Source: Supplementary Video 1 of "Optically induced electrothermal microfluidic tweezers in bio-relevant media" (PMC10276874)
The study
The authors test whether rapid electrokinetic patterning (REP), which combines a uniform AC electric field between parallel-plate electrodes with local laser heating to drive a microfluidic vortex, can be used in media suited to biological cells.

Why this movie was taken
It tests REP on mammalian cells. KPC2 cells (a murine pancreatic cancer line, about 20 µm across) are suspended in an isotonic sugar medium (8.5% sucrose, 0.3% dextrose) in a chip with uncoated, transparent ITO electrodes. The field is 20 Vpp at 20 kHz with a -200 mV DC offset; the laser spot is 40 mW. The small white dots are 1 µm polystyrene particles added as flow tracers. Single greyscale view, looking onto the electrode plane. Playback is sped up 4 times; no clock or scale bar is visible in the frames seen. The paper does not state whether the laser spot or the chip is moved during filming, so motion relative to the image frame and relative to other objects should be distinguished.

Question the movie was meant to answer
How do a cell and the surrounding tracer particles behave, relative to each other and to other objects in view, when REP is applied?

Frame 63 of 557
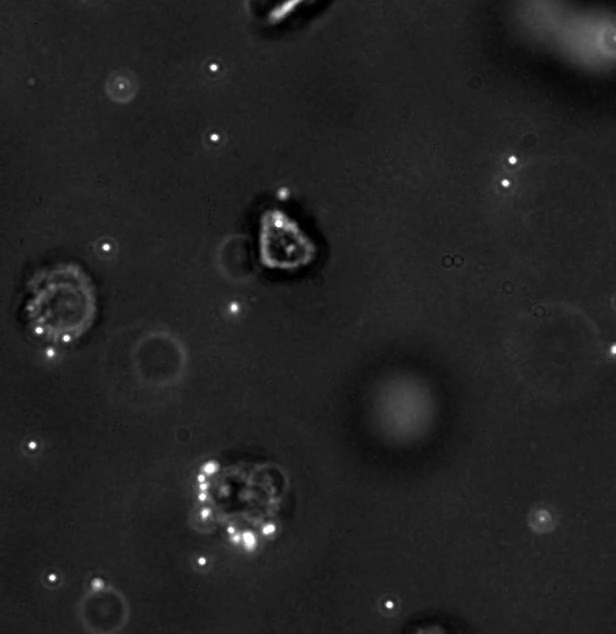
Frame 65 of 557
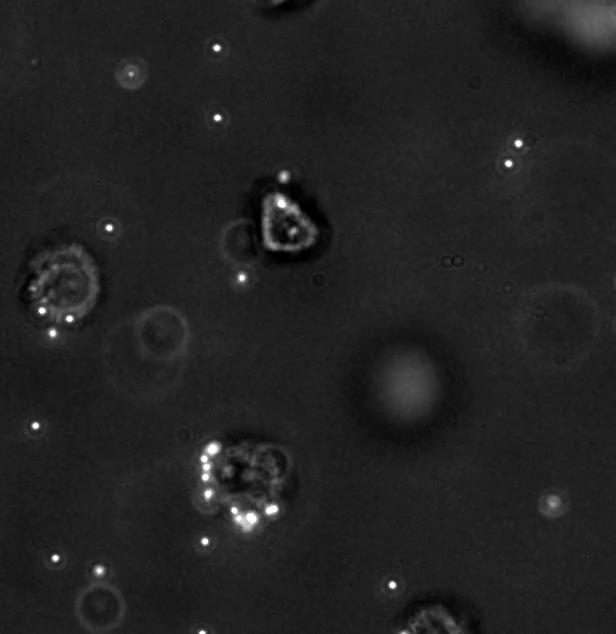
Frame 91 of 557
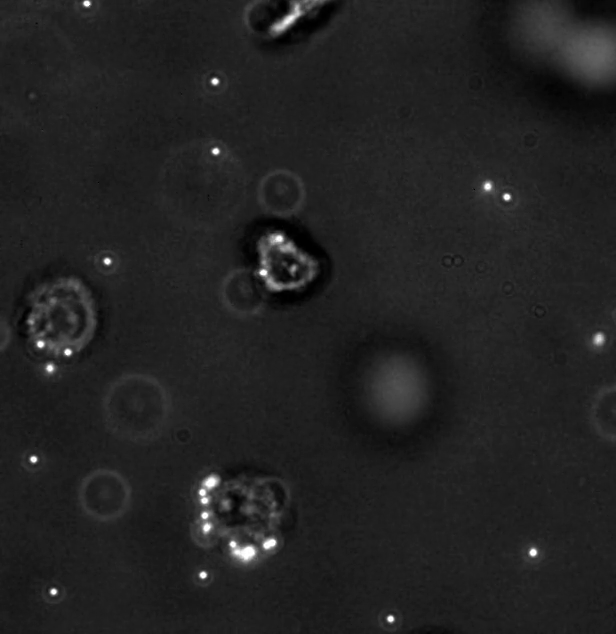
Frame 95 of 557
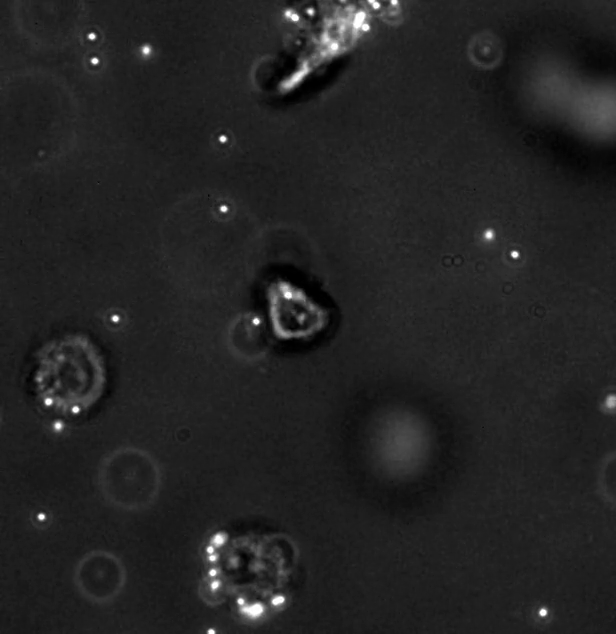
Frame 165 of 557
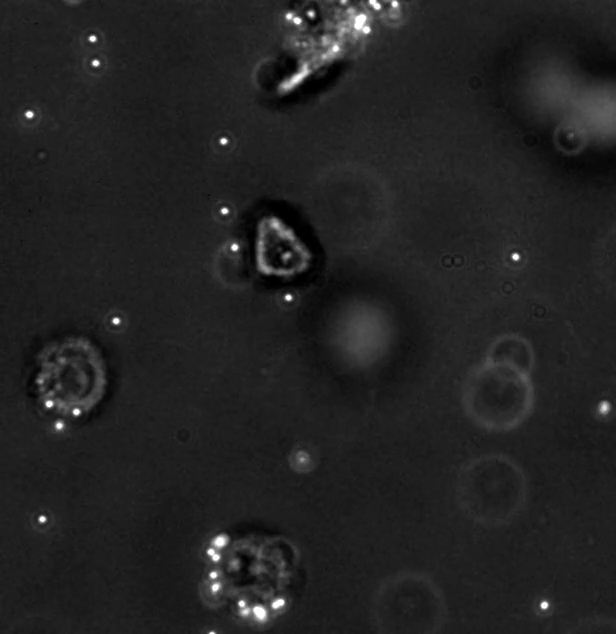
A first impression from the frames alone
A far-out-of-focus cell moves inward, although out-of-focus tracers move outward. Seen: near-focus tracers mostly run inward, and defocused rings mostly run outward as their beads return to focus. The blurred cell goes inward over the substrate for hundreds of frames at nearly constant blur, so it is clearly not in the near-electrode inflow layer. A single toroidal vortex, with inflow at the focal plane and outflow above it, does not obviously predict this. Inference: there may be a second inflow layer near the opposite electrode (stacked vortices, for example if both ITO layers absorb laser light). Alternatively, a non-hydrodynamic force such as dielectrophoresis or thermophoresis may pull the cell, or a 20 µm cell may average the flow over several layers. The notes treat its inward drift as ordinary inflow and do not address the depth conflict.

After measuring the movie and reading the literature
One out-of-focus cell moves against the outflow
One blurred cell, lying out of the focal plane, creeps in bursts toward the laser trap, although all 17 tracks of strongly out-of-focus tracer beads measured in two still stretches of the movie ran away from the trap.

What is untested comes first: the movie has no depth calibration and no laser-only or field-only control, so the cause of the motion described here cannot be settled from it. It concerns one cell.

The observation itself holds. A strongly blurred cell starts below the trapped angular cell and ends beside it. After chip motion is removed it travels 475 px (about 90 µm) over the substrate between frames 63 and 467. In frames 98-176 the chip moved about 5 px and the cell 122 px. In 19 of 19 moving intervals it headed inward.

Tracers behave differently. Slightly defocused beads mostly run inward (18 of 26 tracks; 7 of the 8 exceptions at 290 px or more). In two stretches with a still chip, 17 of 17 tracks of large rings (R>=37 px) go outward; before masking and a stricter score cut this was 80-91% of steps, and the poorer first detector was mixed. Around frames 441-464 two rings stream outward just below the cell as it moves inward.

Two features add to the first note. The blur profile stays constant throughout, and the motion comes in bursts. From frame 482 to 556 the cell is fixed to the chip to about 1 px while the stage moves 129 px and a nearby tracer still flows. A second similarly blurred object stayed put on the chip. I infer, at about 0.7, that the moving cell touches or skims the opposite electrode, about 50 µm away by the supplement's spacer. The second object also shows that not everything blurred moves inward.

Why it moves inward is open. A single torus heated at one plate, as published for REP, has outflow in its upper layer. If both ITO films absorb the laser, a mirrored torus would give inflow along the far plate. But no tracer was resolved in such a layer, and the large rings mostly look like the lower torus. A force on the cell itself or wall slip fits about as well. Averaging over the cell's height is less likely because the outflow is faster than the inflow. The flow centre shifted with the trapped cell in frames 339-372, so the cell rather than the laser may be the attractor.

The paper reports in-plane inflow and tracers swept back into the bulk; Fig 6 shows the blurred cell without comment. Among open papers the nearest is PMC9786868; what is left as new is one cell moving against the expected upper outflow. Refocusing on the top electrode would decide it.

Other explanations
(1) A force on the cell itself in a single vortex: dielectrophoresis in the heat-distorted field, thermophoresis, or electro-osmotic slip at the far wall. FOR: the paper models cells and beads as polarising differently. AGAINST: in Qian et al. the beads studied moved away from heat. No control. About 0.3.

(2) The cell spans inflow and outflow layers and averages them. FOR: it is 10-20 µm across and the crossover height is unknown. AGAINST: strongly defocused tracers go out at 4-6 px/frame, faster than the inward tracks at about 2.4; constant blur and long stalls suggest a wall. About 0.2.

(3) Attraction to, or flow made by, the trapped cell rather than the laser. FOR: in frames 339-372 the flow centre shifted together with that cell. AGAINST: tens of µm is long for dipole forces. Not separable here, because the two centres otherwise coincide. About 0.1.

(4) The cell lies in the same near-electrode inflow layer. AGAINST: in-focus cells and stuck beads are sharp and this cell never sharpens. About 0.05.

(5) Stage, tracking or splice artefact. AGAINST: 122 px of motion while the stage moved about 5 px. Under 0.02.

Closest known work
NEAREST: PMC9786868 (passages opened). REP of 3-11 µm beads between two ITO plates, with heating modelled at the lower one; lower-layer particles move to the laser, upper-layer particles flow away. Same: the two-layer pattern of the tracers here. Left as new: one cell, away from the focal plane, that moves inward where that picture predicts outward motion.

PMC6444741 (passages opened): REP trapping of nanotubes in a single toroidal vortex with a fixed laser and moving stage. Same method; the passages show no far-electrode particle.

PMC7644619 (passages opened): laser-heated convection with beads and Jurkat cells, inward low and outward high, particles stopping where convection balances thermophoresis. Same: direction depends on height. Differs: no electric field; stopped beads lie on the lower substrate.

Searches for stacked or twin electrothermal vortices and inflow at the upper electrode gave nothing closer. Only open-access papers are covered; subscription papers on 3D REP flow could not be checked.

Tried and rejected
The first ring detector was flooded with false circles and gave mixed directions; I kept it only for small rings. Large rings were redone on background-subtracted, stage-static windows. In that pass most inward rings of R 28-36 were the blurred cell itself; masking it and raising the score cut gave the 17 of 17, so the cut was chosen after seeing the data. Inward rings above R 80, the expected sign of an upper inflow layer, were sought and not found convincingly; beads that far out of focus are near the noise, so this absence is weak. Blur width was rejected as a depth measure. The in-focus bead tracks were too few and too contaminated to use alone. A stand-off ring near 21 µm was considered: it rests on two approaches, and slow spells at other distances weaken it.

